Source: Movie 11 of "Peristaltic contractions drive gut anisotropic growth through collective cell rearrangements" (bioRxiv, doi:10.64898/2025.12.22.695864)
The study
The authors culture pieces of embryonic chicken caecum, a blind-ended gut tube, alter their contractions with drugs or optogenetics, and test whether gut movement affects growth.

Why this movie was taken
It is part of setting up optogenetic control of contractions. Short tubular fragments ("P2", from the proximal caecum) from embryonic day 10 embryos lie in culture medium with Ani9, an inhibitor of the calcium-activated chloride channel Ano1. Top row, ChR(-): four fragments without channelrhodopsin. Bottom row, ChR(+): four fragments electroporated with the light-gated channel ChR2(D156C)-mCherry. Blue light (470 nm) is given every 120 s to the dish, as 2-s trains of 100-ms pulses at 5 Hz. Optogenetic experiments were done under red light (590 nm), so the red colour is probably illumination rather than a marker; the caption does not say. Images every 1 s; the printed clock runs from 00 min 00 s to 06 min 29 s. No scale bar.

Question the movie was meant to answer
In Ani9, do fragments with and without channelrhodopsin change shape or move, and if so when, relative to the blue-light pulses?

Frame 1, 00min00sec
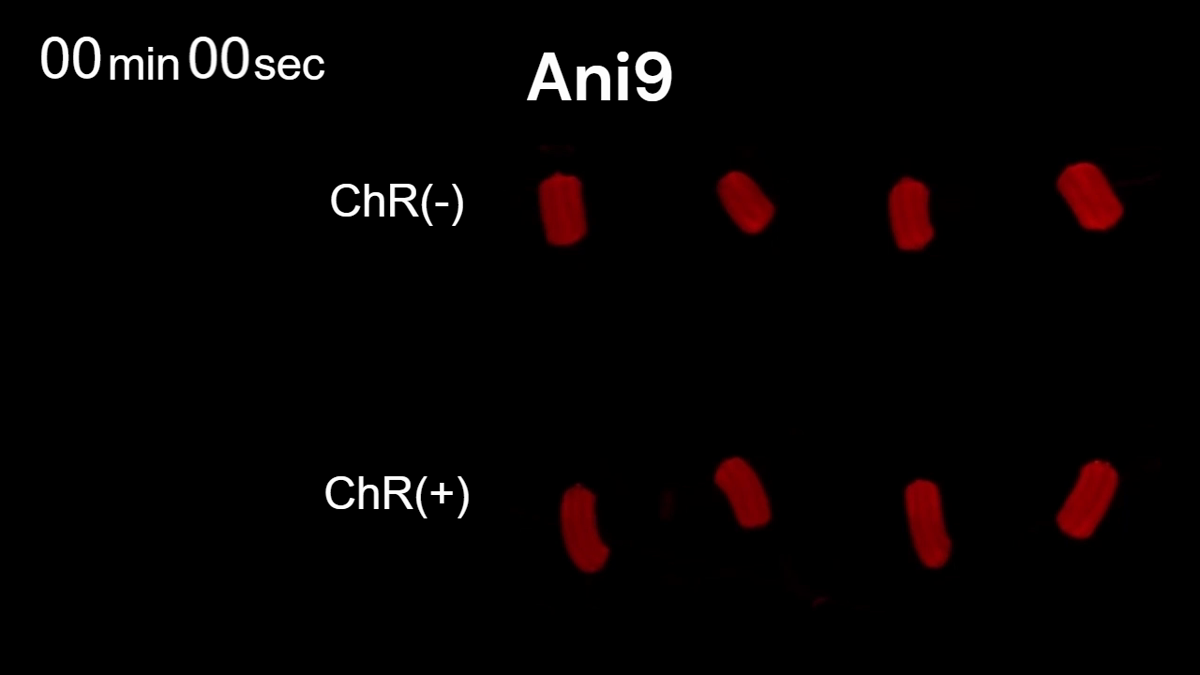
Each fragment is a short piece of embryonic gut tube: an epithelium around a lumen, wrapped in mesenchyme and young smooth muscle. In gut generally, interstitial cells of Cajal (ICCs) act as pacemakers. Calcium released inside them opens Ano1, chloride leaves, and the cell depolarises; the depolarisation can pass through gap junctions to smooth muscle, where calcium entry drives contraction. Ani9 should block the Ano1 step and so weaken or silence spontaneous movement, although at embryonic day 10 muscle may also generate activity of its own.

ChR2(D156C) offers a way around that block. Blue light opens this cation channel and depolarises the cells that carry it, and its slow closing could make the depolarisation outlast the 2-s train. Which cells carry it is not stated; muscle or its neighbours are likely. The ChR(-) fragments test for effects of light alone.

At the start, all eight fragments have smooth walls without an obvious constriction ring, consistent with relaxed muscle, but one frame cannot show whether they are quiescent. Their differing lengths and gentle bends probably reflect dissection and natural curvature. Both rows are similarly bright, which fits illuminated tissue rather than mCherry, so the signal shows tube shape, not channel expression.

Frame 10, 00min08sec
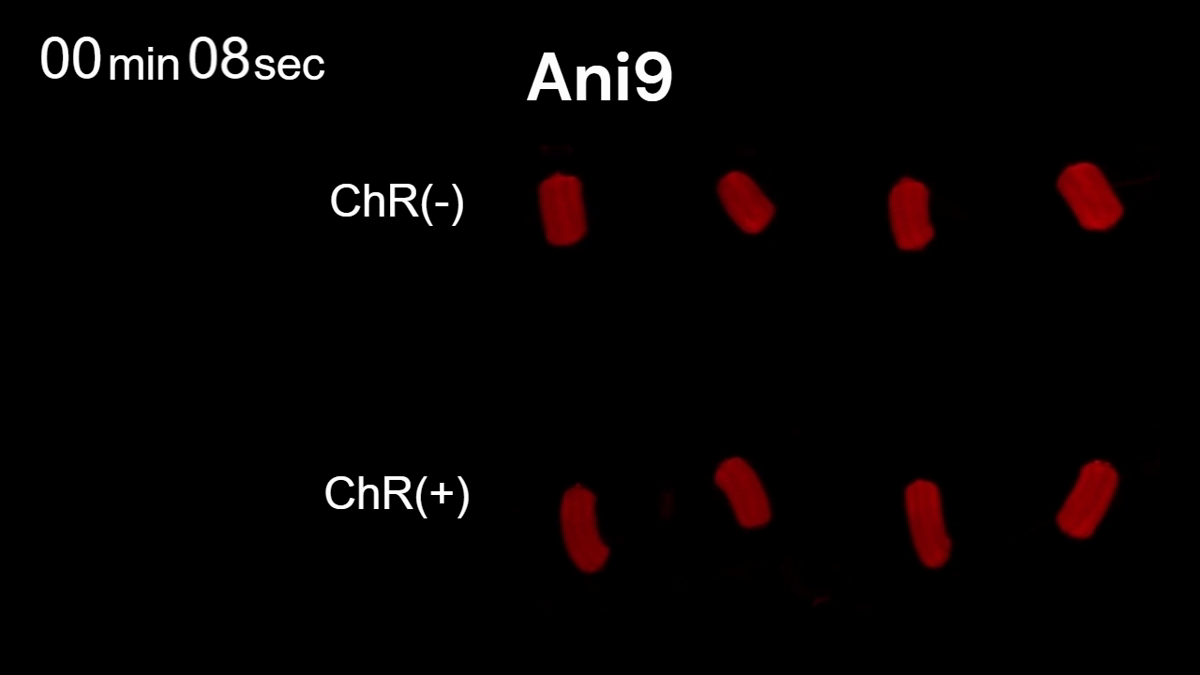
The muscle in all eight fragments stays mechanically quiet for these 8 s: no tube shortens, narrows, bends further or shifts, with or without channelrhodopsin. Smooth muscle that was actively shortening would be expected to change a tube's outline within seconds, so the wall is probably at rest or holding a steady tone.

This fits Ani9 suppressing pacemaker drive, but it is weak evidence. Embryonic gut contractions are often separated by tens of seconds or more, so an untreated fragment could also look still for this long. The matching stillness of the ChR(+) tubes suggests that carrying the channel does not by itself set off contractions under the imaging light, as expected if that light is red and barely opens ChR2. No blue flash is evident, so the channel's response to stimulation remains untested here.

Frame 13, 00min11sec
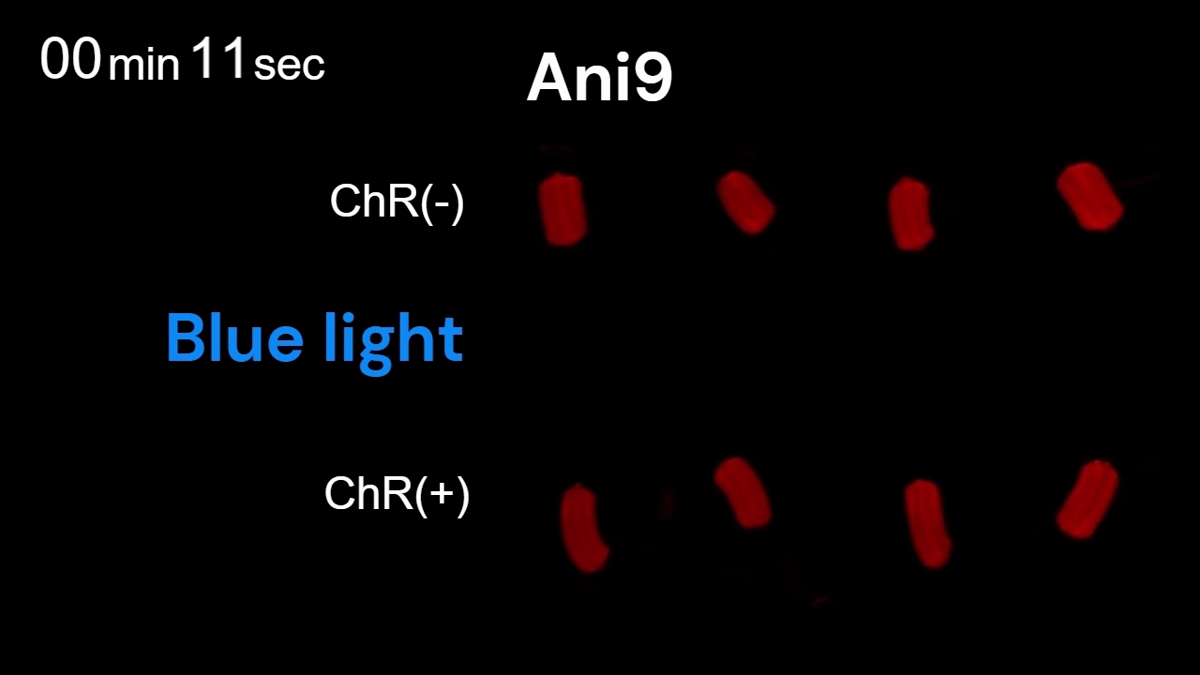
The first blue-light train reaches the dish at 11 s, according to the on-screen label, and no muscle has visibly responded yet. All eight fragments keep the length, width and bend they had at 8 s, so the quiet baseline holds in both groups right up to the stimulus.

Stillness in this first frame does not mean the channel has failed. ChR2 opens within milliseconds and should already be letting cations into the cells that carry it. Smooth muscle is slower: depolarisation must open voltage-gated calcium channels, then calcium-calmodulin must activate myosin light-chain kinase, and phosphorylated myosin must build force. In smooth muscle generally, this takes from a few tenths of a second to seconds, and the train may have only just begun. Because D156C closes slowly, successive pulses probably add to a lasting depolarisation. Any shortening in ChR(+) but not ChR(-) tubes over the next seconds would point to the channel rather than to light or heat.

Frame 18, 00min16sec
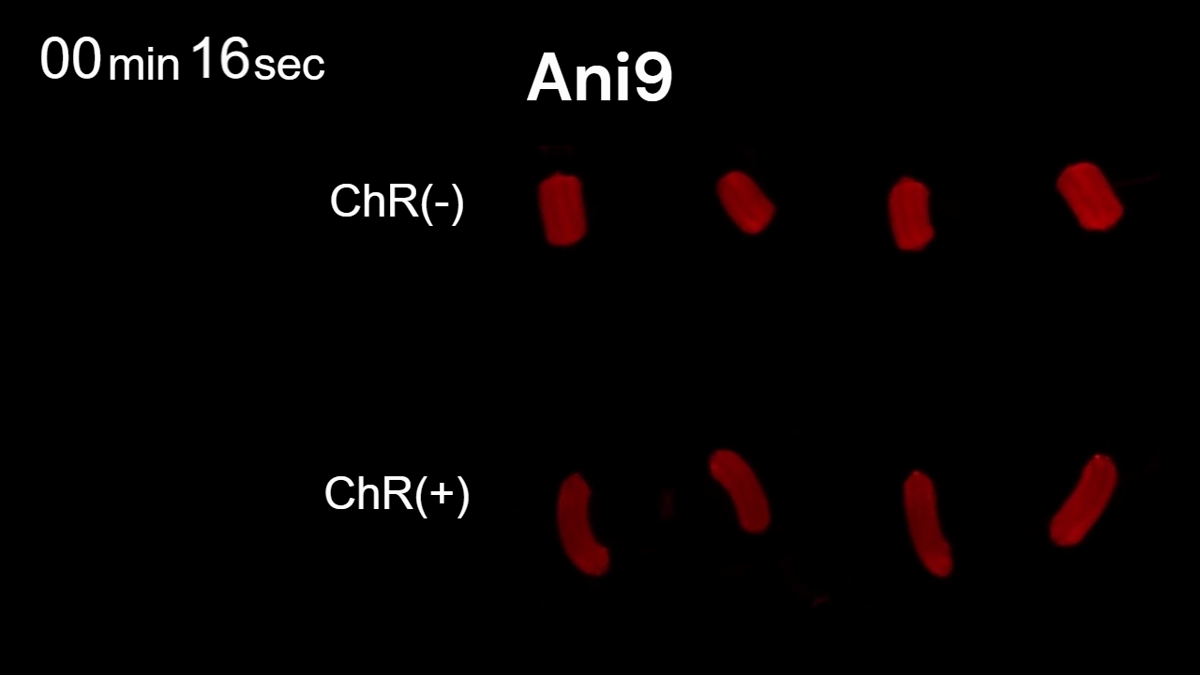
All four ChR(+) tubes contract, becoming slimmer, longer and more curved, while the four ChR(-) tubes keep their shape. The change is clear by 13 s, about 2 s after light onset, and nearly complete by 14 s, when the tubes are about 17-23% longer and 10-14% narrower than at rest; most of that still holds at 16 s. This makes channelrhodopsin the likely trigger, rather than light or heat alone.

Circular muscle probably squeezes each tube: the wall tissue is almost incompressible, so tightening its girth pushes it out lengthwise, as reported for circular contractions in chick gut (PMC8206791). My earlier expectation of tube shortening was therefore wrong. In chick gut, circular muscle matures before longitudinal muscle, which is barely distinguishable in the intestine even at embryonic day 12.5 (PMC12680748), and that fits this shape change. Uneven muscle force or wall stiffness could add the bend.

Narrowing along almost the whole tube, without a visible travelling ring, fits dish-wide light, perhaps helped by gap-junction spread. With Ani9 present, depolarisation can apparently still engage calcium entry and myosin downstream of Ano1. Slow channel closing or slow muscle relaxation could sustain the squeeze.

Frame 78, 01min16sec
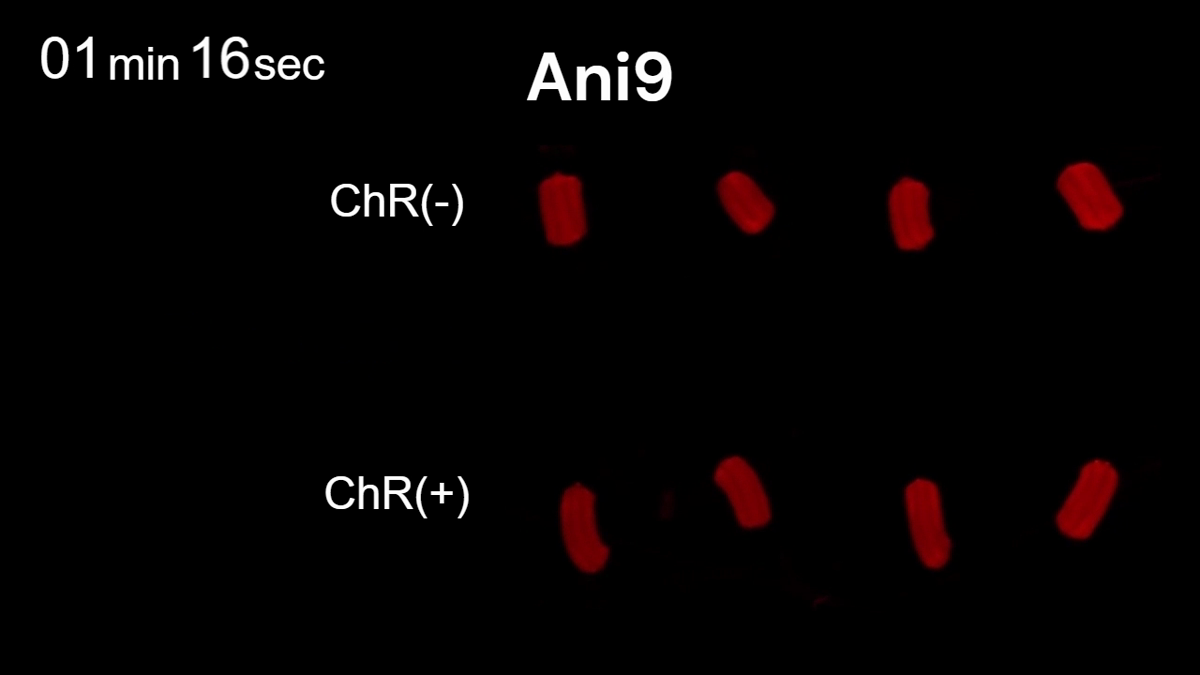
The circular muscle in the ChR(+) tubes relaxes: all four fragments shorten, widen and lose most of their added bend, undoing the light-driven squeeze. About half of the extension is gone by 25 s and some 70% by 36 s, but recovery then continues as a slow tail, and the tubes are still about 2% longer than at rest at 76 s. The squeeze developed in 2-3 s, so release is several times slower, and it differs between tubes: half-release takes about 7 s in the second tube from the left and about 14 s in the leftmost. Probably myosin light-chain phosphatase switches off myosin as calcium is pumped out, while the stretched mesenchyme and epithelium recoil.

In other cells, ChR2(D156C) takes tens of seconds or more to close. If that holds here, the early fast release means much of the muscle force fades before every channel shuts, perhaps because calcium channels inactivate or potassium currents repolarise the cells. The slow tail could still reflect lingering channel current, or simply slow viscoelastic recoil of the wall.

The ChR(-) tubes keep their shape, and no ChR(+) tube shows a second contraction. This longer quiet period better supports Ani9 suppressing spontaneous activity, though these dishes contain no untreated comparison.

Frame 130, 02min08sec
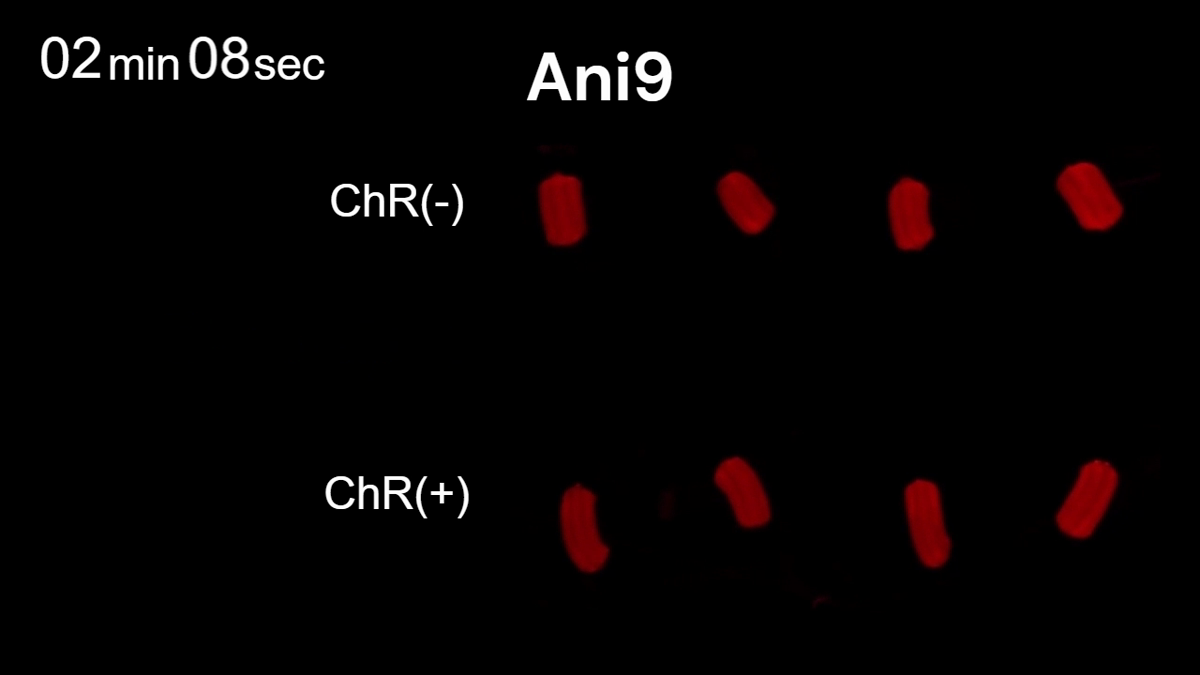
The ChR(+) tubes finish recoiling from the first squeeze: they shorten by a further 1.6-2.0% and widen by about 1% over these 52 s, bringing them back to within about 0.3% of their starting length, while the ChR(-) tubes change by no more than about 0.4%. So slow a return suggests viscoelastic relaxation of the stretched wall, the last of the active force dying away, or both; it is too gradual and too one-directional to be a new contraction.

A spontaneous contraction as strong and slow to relax as the evoked one should have shown up in either group. Its absence strengthens the case that Ani9 has silenced the endogenous rhythm. In this study's Movie 10, unelectroporated fragments without the drug each contract every 30-50 s or so on average, and those in Ani9 do not contract in about six minutes, so this quiet is not normal behaviour for the tissue. Weak or very brief twitches could still be missed.

The ChR(+) muscle is also not re-firing on its own after one contraction. Any channels still open are therefore probably passing too little current to restart calcium entry, or the muscle's calcium channels have not yet recovered.

With trains every 120 s, the next is due at about 131 s. By then both groups are close to a steady baseline, so it can test whether the ChR(+) muscle has regained its ability to contract.

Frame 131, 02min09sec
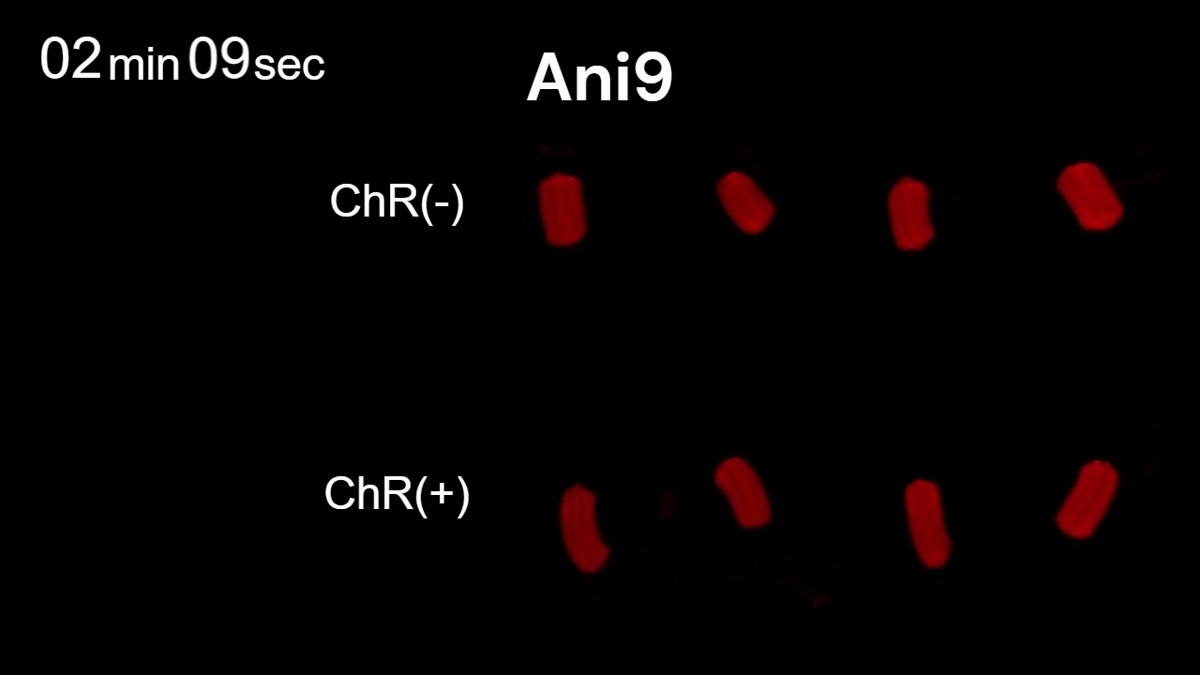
The muscle in all eight fragments stays at rest over this second: no ChR(-) or ChR(+) tube changes length, girth or bend. One second adds little to the case that Ani9 silences spontaneous activity, but it carries the steady baseline to about 2 s before the second train is expected. No light label is showing yet, so the ChR(+) muscle is not contracting ahead of its stimulus. If these tubes narrow and lengthen only after the light comes on, a chance match with a slow intrinsic rhythm becomes less likely as the explanation for the first squeeze.

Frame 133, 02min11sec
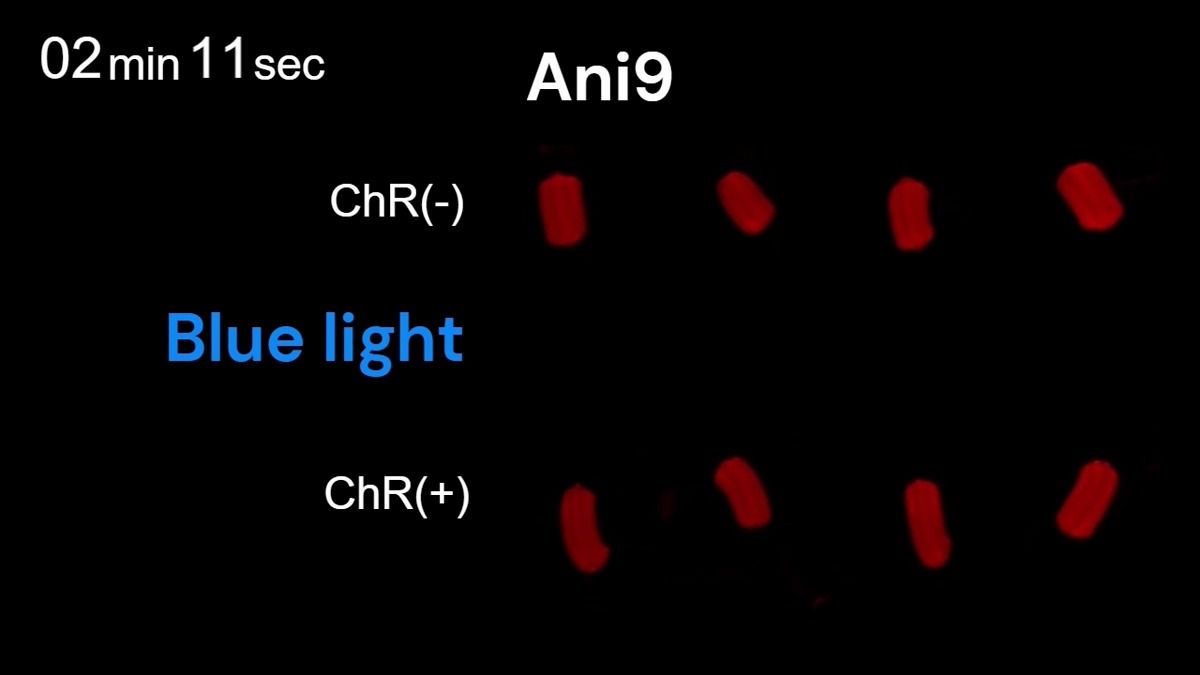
The second blue-light train starts at 131 s, exactly 120 s after the first, and the muscle in all eight fragments is still at rest: no ChR(+) or ChR(-) tube has changed girth, length or bend since 129 s. This is the same state as at the first onset, when the ChR(+) squeeze became clear only about 2 s later, so the lack of movement now does not show that the response has failed.

The ChR(+) muscle therefore went from its relaxation after the first squeeze to this pulse without a visible contraction of its own. In the cells that carry it, the channel is probably already passing current, with calcium entry and force still to build. A squeeze of similar size by about 133 s would suggest that channels, calcium stores and myosin had recovered within two minutes; a weaker one would suggest lasting desensitisation or fatigue.

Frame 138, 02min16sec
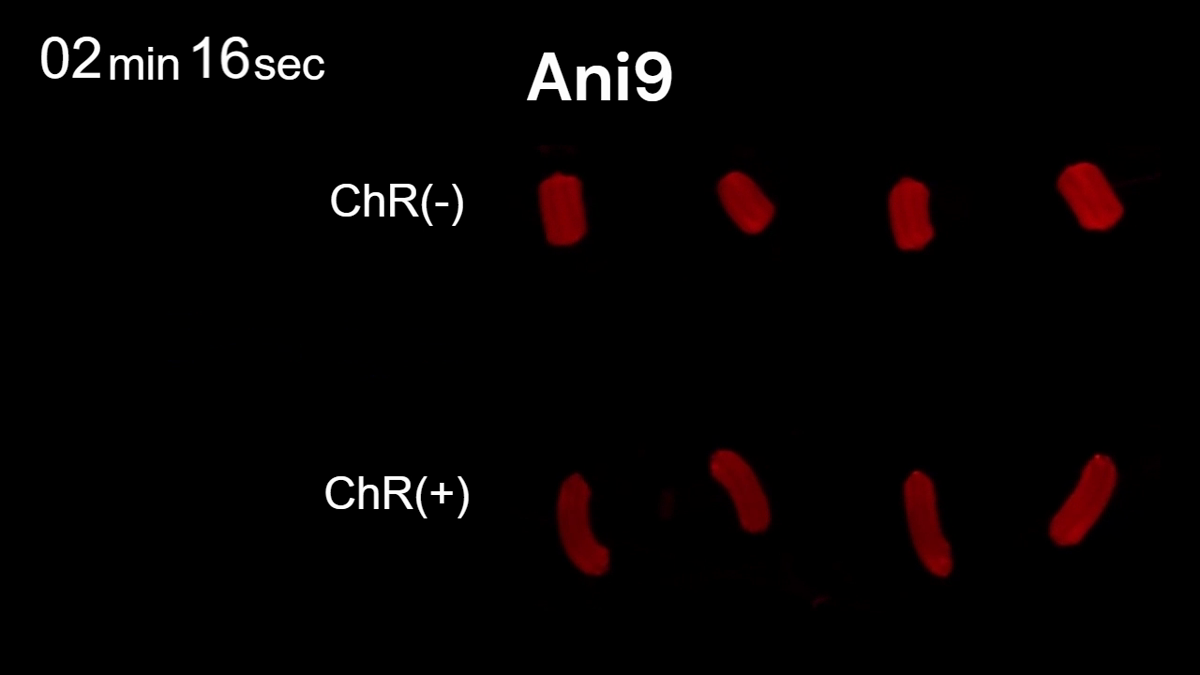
The circular muscle of all four ChR(+) tubes contracts again. The tubes look almost unchanged at 132 s, are clearly slimmer and longer by 133 s, and come close to full extension at 134 s, about 17-23% longer than at rest. The leftmost and third tubes hold this through 136 s, while the other two have given back a tenth or less; the ChR(-) tubes keep their shape throughout. The squeeze repeats the delay and form of the first, including the added bend. Separate fragments contracting together twice, each time about 2 s after light onset, makes a chance match with an intrinsic rhythm very unlikely.

Each tube reaches the same extension as in the first squeeze to within about 1% of its length, so there is no sign of fatigue and two minutes was apparently enough for the contractile machinery to recover. Even if some D156C channels stayed open, the membrane had probably repolarised enough for calcium channels to recover from inactivation and be recruited again. With Ano1 presumably blocked, light is acting as a substitute pacemaker, although the movie cannot show whether muscle or a coupled cell type receives it.

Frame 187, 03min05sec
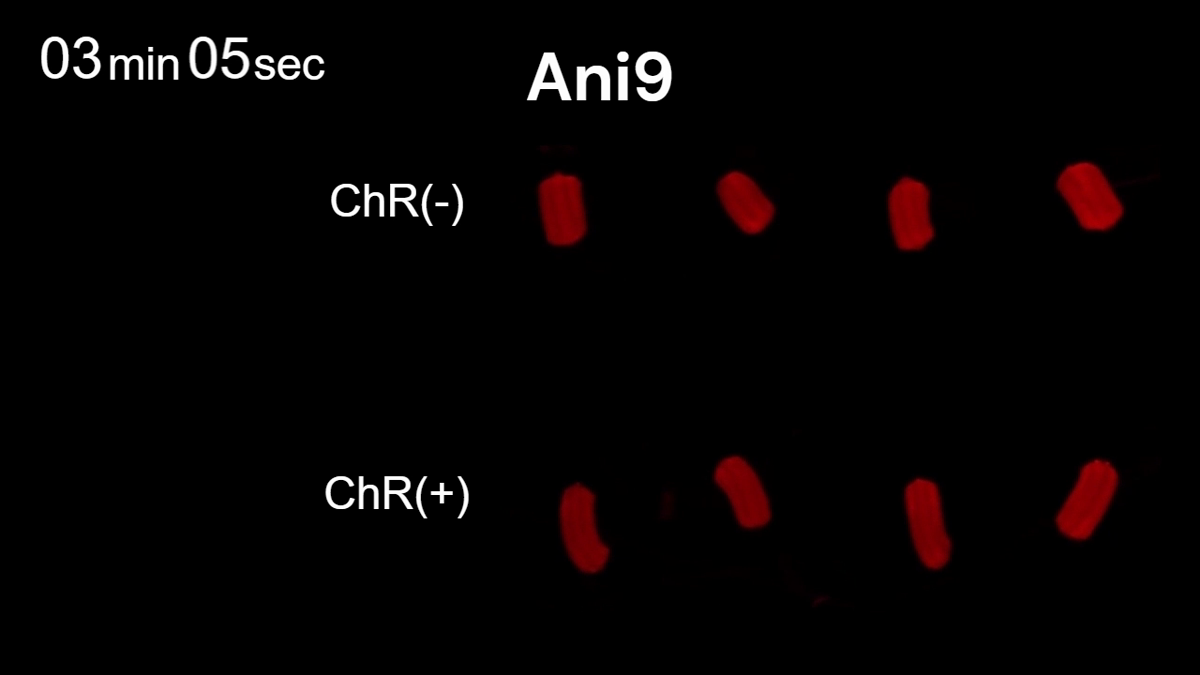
The circular muscle of all four ChR(+) tubes relaxes from its second squeeze, letting the tubes shorten, widen and straighten. About half of the extension is lost by 144 s and two thirds by 152 s; a quarter remains at 161 s, and the tubes are still creeping back at 185 s, when they are about 2.4% longer than at rest. This course matches the first relaxation closely, tube by tube, with the second tube from the left again quickest and the leftmost slowest. The steps that end contraction, probably calcium removal and myosin dephosphorylation, therefore show no slowing after two rounds.

The smooth slowing of the return fits a wall that stores the deformation and recoils viscoelastically as active force fades. Longitudinal muscle is unlikely to be pulling the tubes short: in chick intestine that layer is barely distinguishable even at embryonic day 12.5 (PMC12680748).

One train thus again produces one squeeze, with no visible after-contraction, even if some D156C channels remain open. The ChR(-) tubes stay still throughout, consistent with continued Ani9 suppression and no delayed effect of light alone.

